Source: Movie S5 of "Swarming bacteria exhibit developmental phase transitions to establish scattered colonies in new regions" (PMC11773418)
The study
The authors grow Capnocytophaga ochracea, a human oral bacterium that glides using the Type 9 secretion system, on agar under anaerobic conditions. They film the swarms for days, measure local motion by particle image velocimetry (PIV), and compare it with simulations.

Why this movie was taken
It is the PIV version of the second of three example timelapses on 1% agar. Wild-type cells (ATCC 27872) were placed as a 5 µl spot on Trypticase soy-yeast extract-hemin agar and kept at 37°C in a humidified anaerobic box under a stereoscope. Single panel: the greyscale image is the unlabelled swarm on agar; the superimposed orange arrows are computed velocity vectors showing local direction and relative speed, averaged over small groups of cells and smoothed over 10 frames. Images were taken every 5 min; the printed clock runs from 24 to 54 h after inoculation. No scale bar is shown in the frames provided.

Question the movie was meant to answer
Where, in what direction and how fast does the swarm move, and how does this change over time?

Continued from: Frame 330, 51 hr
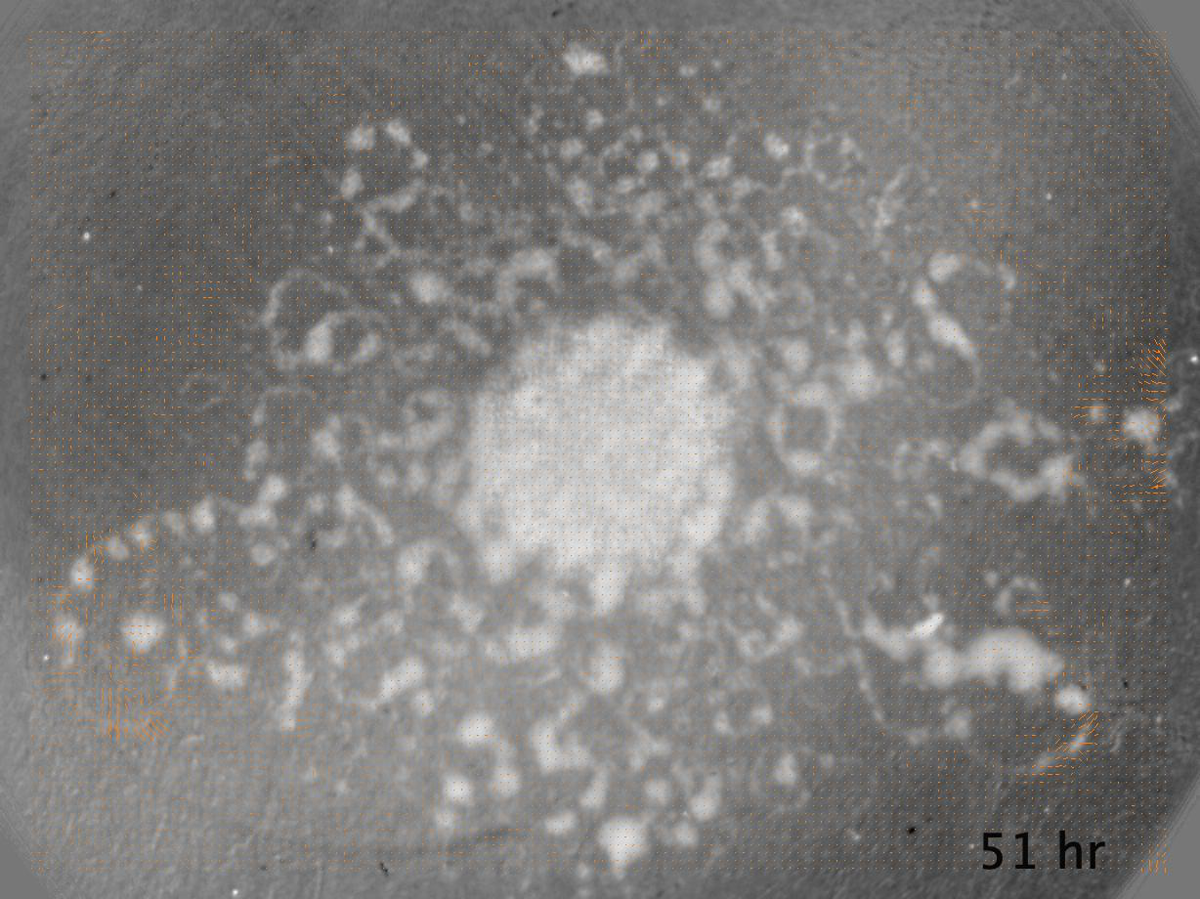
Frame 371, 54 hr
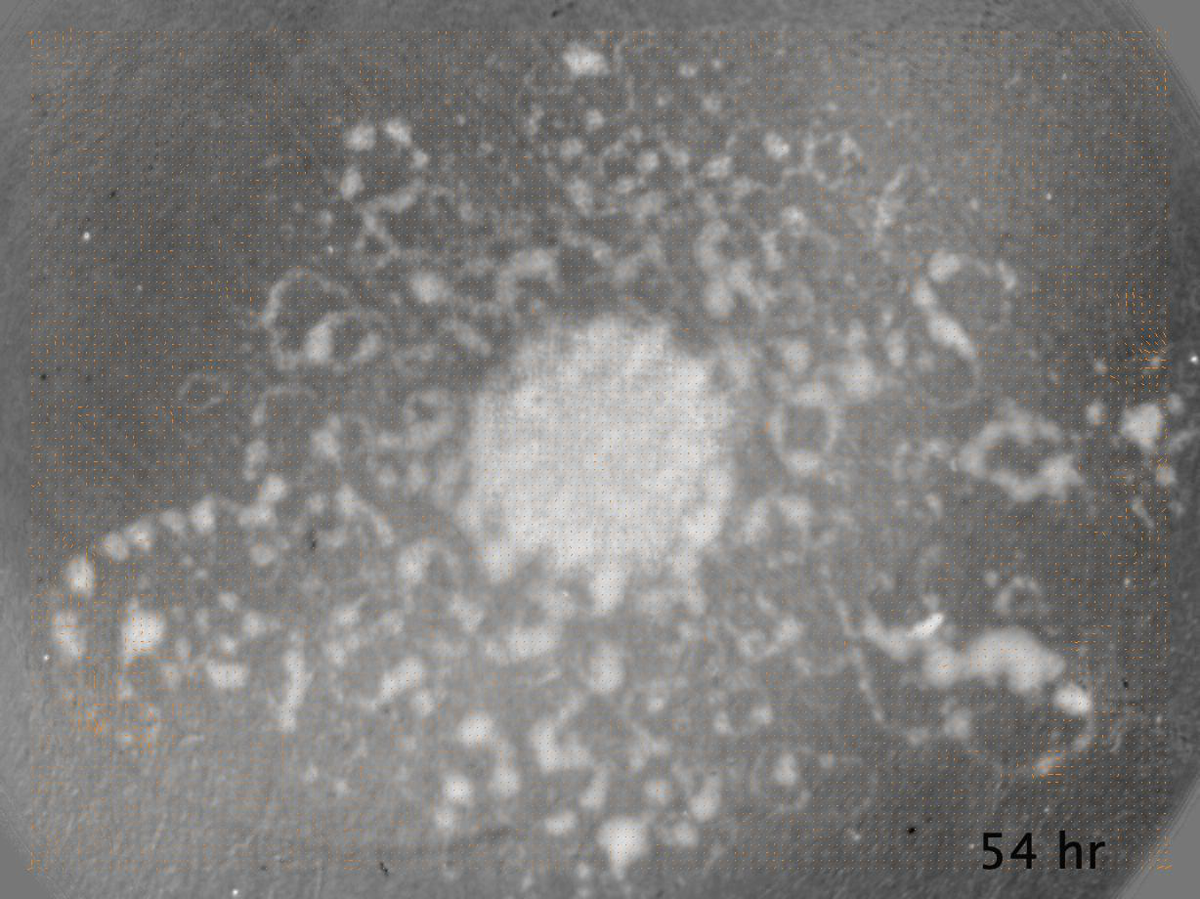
The swarm is settling almost everywhere, and even the thin groups that escaped earlier clumping are now condensing. Beyond the right-hand ring, the strong vectors along the analysed limit fade over about an hour to a small remnant, while the central bead enlarges and several small beads stand out around it. In the diffuse patch below the left arch, motion weakens more gradually and faint small beads appear. Sparse cells therefore seem to delay clumping rather than avoid it, and they probably form smaller beads because fewer cells are available locally.

The arch's beads hold their positions and brighten, with little sign of merging, which suggests growth or continued local recruitment. The bead inside gains a short tail, perhaps cells joining or leaving it. The lower-right front thins to a nearly stationary rim ending in a small clump. The faint outlying ring sharpens without widening. Quiet PIV means little group displacement; individual cells could still be gliding within the beads.

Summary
*Capnocytophaga ochracea* spreads by combining growth with surface gliding; cells of this species without a Type 9 secretion system do not move (PMC9127263), and in related bacteria its motor moves the adhesins that pull cells along. At 24 h, the dense inoculum mound was already nearly still, while sparse groups around it moved in isolated patches. By 31 h, these groups had spread into a broken ring of streams, tips and small widening loops, and cells nearer the mound had thickened into quiet loops and clumps. Loops were opening and widening from about 25 h, and from about 35 to 39 h most leading groups did so. From about 39 to 43 h, rims began to break into beads, and several groups split into a bead that stayed and a thin arc that left. By 54 h, bright clumps and rings filled the surround, with only weak motion left. The pattern suggests that crowding slows group movement while thin fronts carry it outward, although growth, adhesion, surface fluid and nutrient loss probably also contribute.

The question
The movie answers this partly. The place is clear: coherent motion lies in small groups outside the mound, and the active belt shifts outward as inner groups settle, from a typical distance of nearly two mound radii from the centre at 24 h to about three at 35 h and four at 47 h. The direction is mixed early; along widening rings and arches, vectors point outward across the rim, so much of the flow is local expansion in all directions, including back toward the colony. Motion rises before it falls: the area in coherent motion more than doubles from about 26 h to a peak near 35 h, when the fastest groups are also fastest, then drops to a few per cent of that peak by 54 h. The left front gains about half a mound-width from 24 to 31 h, about a third more by 39 h, then less than a tenth per interval. Absolute speed is unavailable without scales for distance and vectors. Thin cells that PIV cannot track, circulation within rims, single-cell gliding and movement beyond the analysed field remain unresolved.

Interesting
1. Groups repeatedly split into a quiet bead and a mobile arc (near the bright particle by 39 h, at the left arch by 43 h). This could mean gliding cells separate by density. The split is clear; the cause is uncertain. Mixing a few fluorescent cells into the swarm, if an anaerobic-compatible label works, would allow speed to be measured against local density.

2. The left arch broke into a row of beads, first near the mound and then toward its outer tip (43 to 51 h), with spacing that widened outward. This suggests an instability along the rim whose wavelength may depend on local band thickness. I am confident of the beading, less so of cell transport along the rim. Bead spacing could be compared across agar stiffness, surface wetness and adhesin mutants, and with gliding blocked after the rim forms.

3. Rings widened for hours and then froze. The one just right of the mound grew by about a sixth until 26 h, then kept its size and brightened to 54 h, while outer rings widened longer before beading. Matrix, adhesion, crowding or local nutrient depletion might set when a rim stops; this is a guess. Local nutrient addition, matrix-degrading enzymes and single-cell tracking could show whether its cells are stalled, bound or still circulating.

